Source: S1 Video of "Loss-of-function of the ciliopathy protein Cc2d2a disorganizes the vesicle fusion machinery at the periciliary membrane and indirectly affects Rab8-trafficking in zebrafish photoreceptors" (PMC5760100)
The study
The authors use live imaging and electron microscopy in zebrafish retina to study how opsins, the light-detecting proteins, are carried to the outer segment (a specialised cilium), and whether the small GTPase Rab8 takes part.

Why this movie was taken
It films two tagged proteins together in the retina of a living, anaesthetised 5-day-old larva. Cone photoreceptors carry a stable mCherry-Rab8a transgene. Rhodopsin-GFP is heat-shock induced from a transiently injected construct. No mutation is mentioned for this movie. Three panels: left, mCherry-Rab8a (greyscale); middle, Rhod-GFP (greyscale); right, merge (Rab8a magenta, rhodopsin green). Labels mark outer segments (OS, top), inner segments (IS) and synapse (S, bottom); labels and arrowheads are added by the authors. Single focal plane, spinning disk microscope, 60x objective, 1 frame per second, shown at 15 frames per second. Some frames of the file are repeats. No clock or scale bar is visible in the frames supplied.

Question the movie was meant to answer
Where are the Rab8a and rhodopsin signals in living photoreceptors, and how does each behave over time relative to the other?

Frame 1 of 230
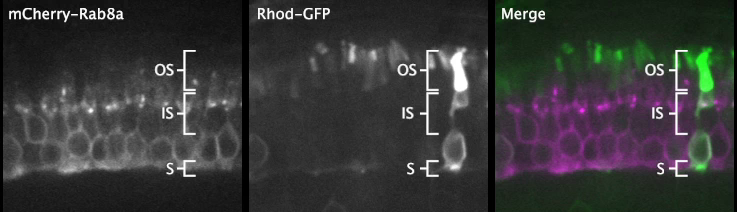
Cone photoreceptors stand side by side here, each a polarised cell that makes opsin in its inner segment and sends it to the outer segment, a modified cilium packed with light-sensing membrane. Outer segments constantly renew this membrane, so opsin must travel from the ER and Golgi to the cilium base and pass through the narrow connecting cilium. In other work, Rab8, a GTPase that cycles between cytosol and membranes, has been proposed to help carriers dock and fuse near that base (PMC4617701), although mouse photoreceptors deliver rhodopsin without Rab8a (PMC4987053). Filming both proteins each second can test whether they share moving carriers.

At the start, mCherry-Rab8a forms bright puncta in a row across the inner segments, a short way below the outer segment bases rather than against them, with a few puncta nearer the cilium. The synaptic layer carries a strong, more even Rab8a band, and the outlines of the dark nuclei a weaker one; little enters the outer segments. Rhodopsin-GFP is mosaic, as expected from transient injection. One cell has delivered most of its rhodopsin to an intensely bright outer segment, yet some remains in the apical inner segment, around the nucleus and at the synapse, perhaps newly made or spilled over by strong expression. Other outer segments carry patchy signal without visible labelled cell bodies, probably from earlier expression. A single frame cannot show which pools move.

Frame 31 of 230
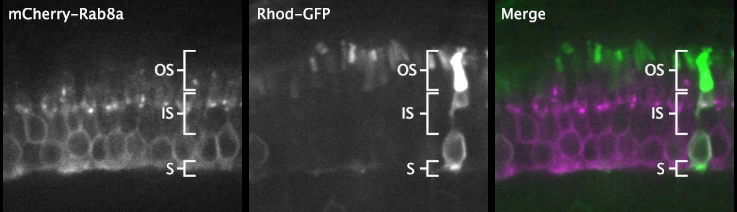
The photoreceptors show no visible change over this interval. The apical Rab8a puncta keep their places and relative brightness, and the rhodopsin-rich cell keeps the same pools in its outer segment, inner segment, around the nucleus and at the synapse. This stillness cannot be read as stable docking or as stalled transport, because even the fine detail does not change and this stretch probably repeats a single recorded moment.

The frames do add something about position. In the strongly labelled cell, Rab8a and rhodopsin signals overlap in a small patch of the apical inner segment, below the outer segment. Opsin leaving the Golgi could share membrane with Rab8a there, but a single focal plane at this resolution could equally superimpose separate compartments lying close together. Only movement of both signals together would favour a shared carrier, and none has been shown so far.

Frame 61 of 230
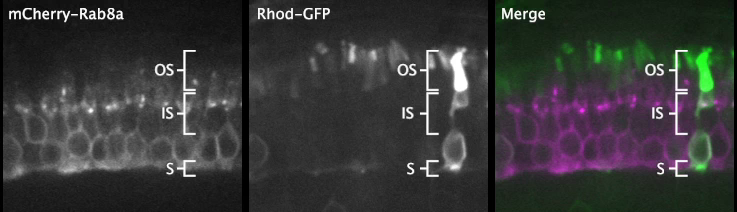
The photoreceptors again show no visible change. The Rab8a puncta in the apical inner segments and every rhodopsin pool in the bright cell are the same, down to fine detail, so this is still one held moment. It says nothing about whether carriers are docked, slow or fast.

The rhodopsin-rich cell does show how its inner-segment pool is arranged. Rhodopsin fills a cap directly beneath the outer segment, dimmer at its centre than around it, and a thin strand runs from it along one side of a dark, unlabelled zone toward the cell body. The patch shared with Rab8a lies at the lower edge of that cap, level with the Rab8a puncta of neighbouring cones, not against the outer segment itself. That would fit a Golgi or post-Golgi compartment better than a docking site at the cilium base, but no organelle marker is present, so this is a guess. In zebrafish cones the mitochondria sit apically, beyond the stretch of inner segment next to the nucleus (PMC3879297), so they more likely account for the cap's dim centre. The dark zone below is probably a neighbour's body, past which this cell narrows to its strand.

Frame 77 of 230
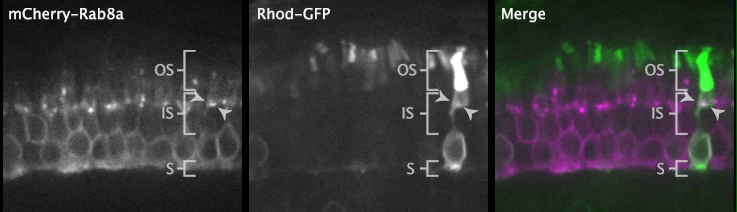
The photoreceptors still show no visible change: the Rab8a puncta and every rhodopsin pool keep the same position and relative brightness. Rhodopsin neither visibly leaves the inner-segment cap nor enters the outer segment, but this still looks like a held moment, so it cannot tell us how fast either protein moves.

The authors' arrowheads now single out the lower part of the rhodopsin-rich cell's cap. Rhodopsin there is slightly concentrated along the lower edge, brighter than the cap above it, and Rab8a puncta lie at the same level. Rhodopsin could be concentrating in Golgi or post-Golgi membrane that also recruits Rab8a, before moving on through the apical inner segment. The fainter rhodopsin between this edge and the outer segment could then be carriers in transit or plasma membrane, which this resolution cannot separate. The useful test is whether these paired signals stay together or part once real time resumes.

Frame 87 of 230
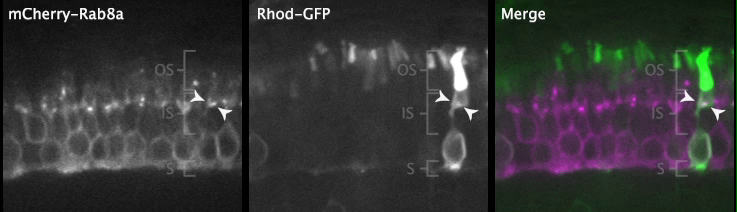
The rhodopsin-rich cone keeps its pools in place now that real time runs: the outer segment, the inner-segment cap with its brighter lower edge, the strand to the cell body, the rim around the nucleus and the synaptic patch all hold their shape over ten seconds. The Rab8a puncta also stay in their row. The elongated Rab8a patch between the arrowheads coincides with the brightest rhodopsin at the cap's lower edge and neither splits nor moves toward the outer segment. The round Rab8a punctum next to it has no rhodopsin and probably belongs to the next cone. Such puncta are more likely membrane compartments that persist for seconds, such as Golgi or recycling endosomes, than carriers crossing the inner segment, though a paused carrier would look the same. Rab8a molecules could still exchange with cytosol unseen.

A smaller Rab8a punctum also holds still above the main row, beside the bright cell and near the level of its outer segment base. It has no obvious rhodopsin partner and probably belongs to a neighbouring cone, so Rab8a need not mark one compartment only. No joint movement has appeared yet.

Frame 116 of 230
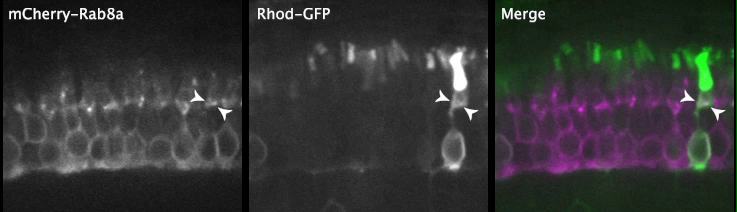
Rab8a compartments now begin to shuffle along the cell axis, while the overlapping patch in the rhodopsin-rich cone stays put. In a cone far from that cell, a bright Rab8a punctum lying above the main row slides toward the cell body by about a quarter of a cell-body width in some 15 seconds, then partly returns. Most puncta in the row keep their level, so the tissue is not drifting with it; motors or jostling along microtubules could move a compartment this slowly.

At the lower edge of the rhodopsin-rich cap, the Rab8a patch broadens and loses about a third of its contrast over half a minute, and the brightest rhodopsin there fades by about a tenth, but neither moves toward the outer segment. This favours a lasting Golgi or post-Golgi compartment whose membrane spreads or tilts out of focus. The isolated Rab8a punctum near the outer-segment base also fades while barely shifting, more than bleaching of steady puncta explains. Beside the tip of the bright outer segment, a rhodopsin spot without Rab8a appears partway through, perhaps a shed fragment. The bright outer segment is too strongly exposed for added rhodopsin to show, and small or fast carriers could be missed.

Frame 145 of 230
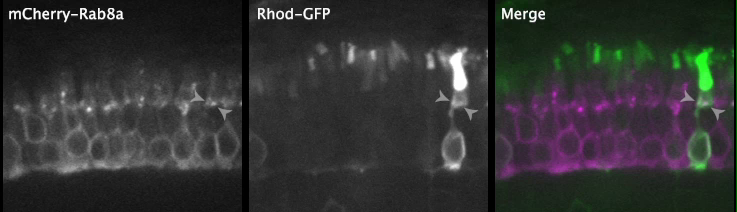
Rab8a compartments move both ways along the cell axis. In the cone far from the rhodopsin-rich cell, the high Rab8a punctum jumps toward the outer segment by about an eighth of a cell-body width in four seconds, then falls back within about ten. Such steps and reversals suggest motors pulling a tethered compartment, though the movie shows no motor. It does not enter the outer segment and has no rhodopsin.

In the rhodopsin-rich cone, the broadened Rab8a patch becomes a more compact spot at the lower edge of the cap. Rhodopsin does not condense with it: late in this half minute the brightest rhodopsin lies toward one side of the cap and slightly nearer the outer segment. The two proteins therefore rearrange independently, as expected if Rab8a marks a small domain within or beside a larger rhodopsin-bearing compartment; slight focal tilt could contribute.

The isolated Rab8a punctum near the outer-segment base first brightens again, so Rab8a was not simply being lost there. In the last few seconds it stretches toward the cell body along the side of its inner segment. The rhodopsin spot beside the bright outer segment's tip shifts sideways, away from that cell. No carrier with both proteins is seen.

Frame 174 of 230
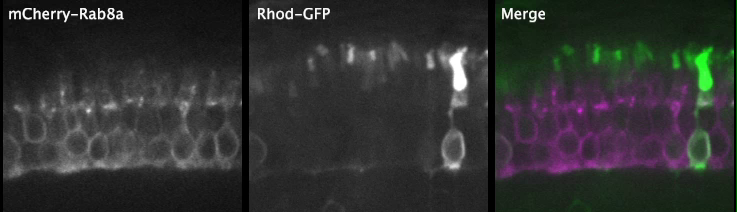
Rab8a spreads along the side of the neighbouring cone's inner segment. The punctum that sat near the outer-segment base stretches toward the cell body in about ten seconds, by about a third of a cell-body width, and becomes two spots that stay there. Rab8a also faintly outlines a dim, four-sided area above this cone's wedge, probably the mitochondria-filled apical inner segment, and the spots lie on its edge. The membrane has therefore moved or redistributed along the cell surface, away from the outer segment, and not through the middle of the cell. The wedge itself persists and draws out a thin tail into the stalk toward the cell body, without detectable rhodopsin-GFP. Rab8a thus gathers and moves here whether or not tagged rhodopsin is present.

In the rhodopsin-rich cell, the Rab8a patch stays compact at the cap's lower edge, while the brightest rhodopsin now lies to one side and slightly closer to the outer segment. The whole cap barely shifts, so this is a local rearrangement or focal tilt, not export. A small swelling on the strand toward the cell body stays put over this half minute and does not behave like a travelling carrier. No joint movement toward the outer segment is seen.

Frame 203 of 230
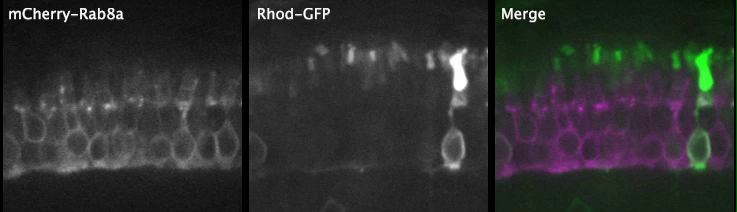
A Rab8a compartment makes a full excursion along the cell axis. In a cone well away from the rhodopsin-rich cell, the bright punctum at the lower edge of the row, level until now, travels toward the outer segment by about a third of a cell-body width in some 15 seconds, dimming as it goes, pauses, and is most of the way back by the end of this half minute. It can be followed at every position between, so one compartment is moving; Rab8a is not merely switching between two fixed membranes. Neighbouring puncta and cell-body outlines do not shift with it. The high punctum in a nearby cone also steps toward the outer segment and partly returns. Such two-way motion fits opposing microtubule motors, a guess here, and neither punctum enters an outer segment.

Beside the rhodopsin-rich cone, the neighbour's Rab8a reappears within a few seconds at the apical end of its side streak while lower spots still persist. Rab8a may be redistributing along one elongated membrane, or a second part may be coming into focus. Rhodopsin in the bright cell keeps its cap, strand and cell-body rim. The moving puncta have no detectable rhodopsin, but those cones carry little tagged rhodopsin, so this only weakly tests shared carriers.

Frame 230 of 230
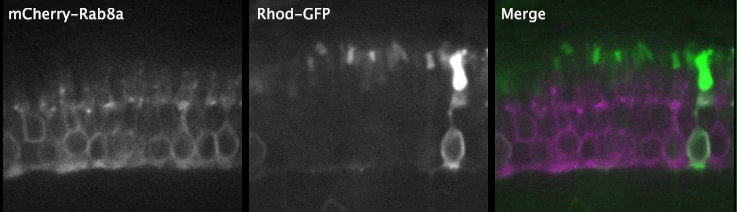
Rab8a membranes settle back toward their earlier positions. In the cone well away from the rhodopsin-rich cell, the punctum that moved toward the outer segment completes its return to the lower edge of the row within about ten seconds, so the excursion delivered no visible Rab8a apically. In the neighbour of the bright cone, the side streak fades along its length while Rab8a remains at its apical end, where the isolated punctum first sat. Because Rab8a also outlines the rest of this apical inner segment, the streak is probably membrane along its edge. The wedge's thin tail narrows and separates, leaving a compact body above a small spot in the stalk; whether that is fission or part of the membrane leaving focus cannot be told.

In the rhodopsin-rich cone, the Rab8a patch stays compact at the cap's lower edge, while the brightest rhodopsin lies beside it and slightly nearer the outer segment. The two proteins share a region but are not seen travelling together. That gives no support for large shared carriers, though small or fast ones could escape detection. The outer segment is too bright to reveal added rhodopsin, and the movie cannot show whether rhodopsin delivery needs Rab8a.

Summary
Cones make opsin in the inner segment and send it through a narrow cilium to renew the outer segment. Here mCherry-Rab8a marks puncta in a row below the outer segment bases, cell-body outlines and a strong synaptic band. Rhodopsin-GFP fills one cell's outer segment, with smaller pools in its inner segment, around its nucleus and at its synapse.

Frames 1 to 76 are one held moment. Frames 77 to 230 run in real time, about two and a half minutes. Most Rab8a puncta kept their level, but a few shuffled up and down the cell axis, by up to about a third of a cell-body width, and came back. Rhodopsin kept its overall layout, with only local rearrangement inside the cap. The synaptic pool lost about a quarter of its signal while the nuclear rim hardly changed; other outer segments dimmed by 13–19%, so bleaching or focus may explain much of this. The cells thus hold lasting, locally mobile Rab8a compartments, with no resolved traffic into the outer segment.

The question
The movie answers partly. Location is fairly clear: frames 1 and 61 place Rab8a in inner-segment puncta and at the synapse, and rhodopsin mainly in outer segments. They overlap at the lower edge of the bright cell's cap (frame 116). Behaviour differs: Rab8a puncta move both ways along the cell axis (frames 87–102, 126–130, 176–215), whereas rhodopsin shows no matching shuttling and no carrier bearing both is seen. Within the cap, the brightest rhodopsin shifts off the Rab8a patch, which stays (frames 97–174). This does not support large shared carriers. However, there is one bright cell and one focal plane, one-second sampling could miss small or fast carriers, its outer segment is saturated, and need for Rab8a is untested.

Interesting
First, Rab8a puncta shuffle and return. One travels toward the outer segment and back in about 35 seconds while its neighbours and the cell outlines stay still. The authors' companion movies describe the same shuffling for Rab8a in cones and rods, but not for Rab3aa in rod inner segments. Opposing microtubule motors are my guess; I am confident of the motion, not the cause. Motor inhibition would test it.

Second, a neighbouring cone without detectable rhodopsin-GFP keeps a Rab8a wedge whose tail extends and separates, while Rab8a redistributes along the edge of its apical inner segment (frames 140–226). Rab8a membranes may be active whether or not tagged rhodopsin is present. I am fairly sure of the structure, unsure of its identity. Golgi, recycling-endosome and basal-body markers would test it.

Third, the bright cell keeps rhodopsin around its nucleus and at its synapse. Strong expression may exceed ciliary delivery, or the rim may be newly made protein in the ER. The location is certain, the cause is not. Lower expression and a photoconvertible rhodopsin, followed for hours, would show whether these pools reach the outer segment or are degraded.

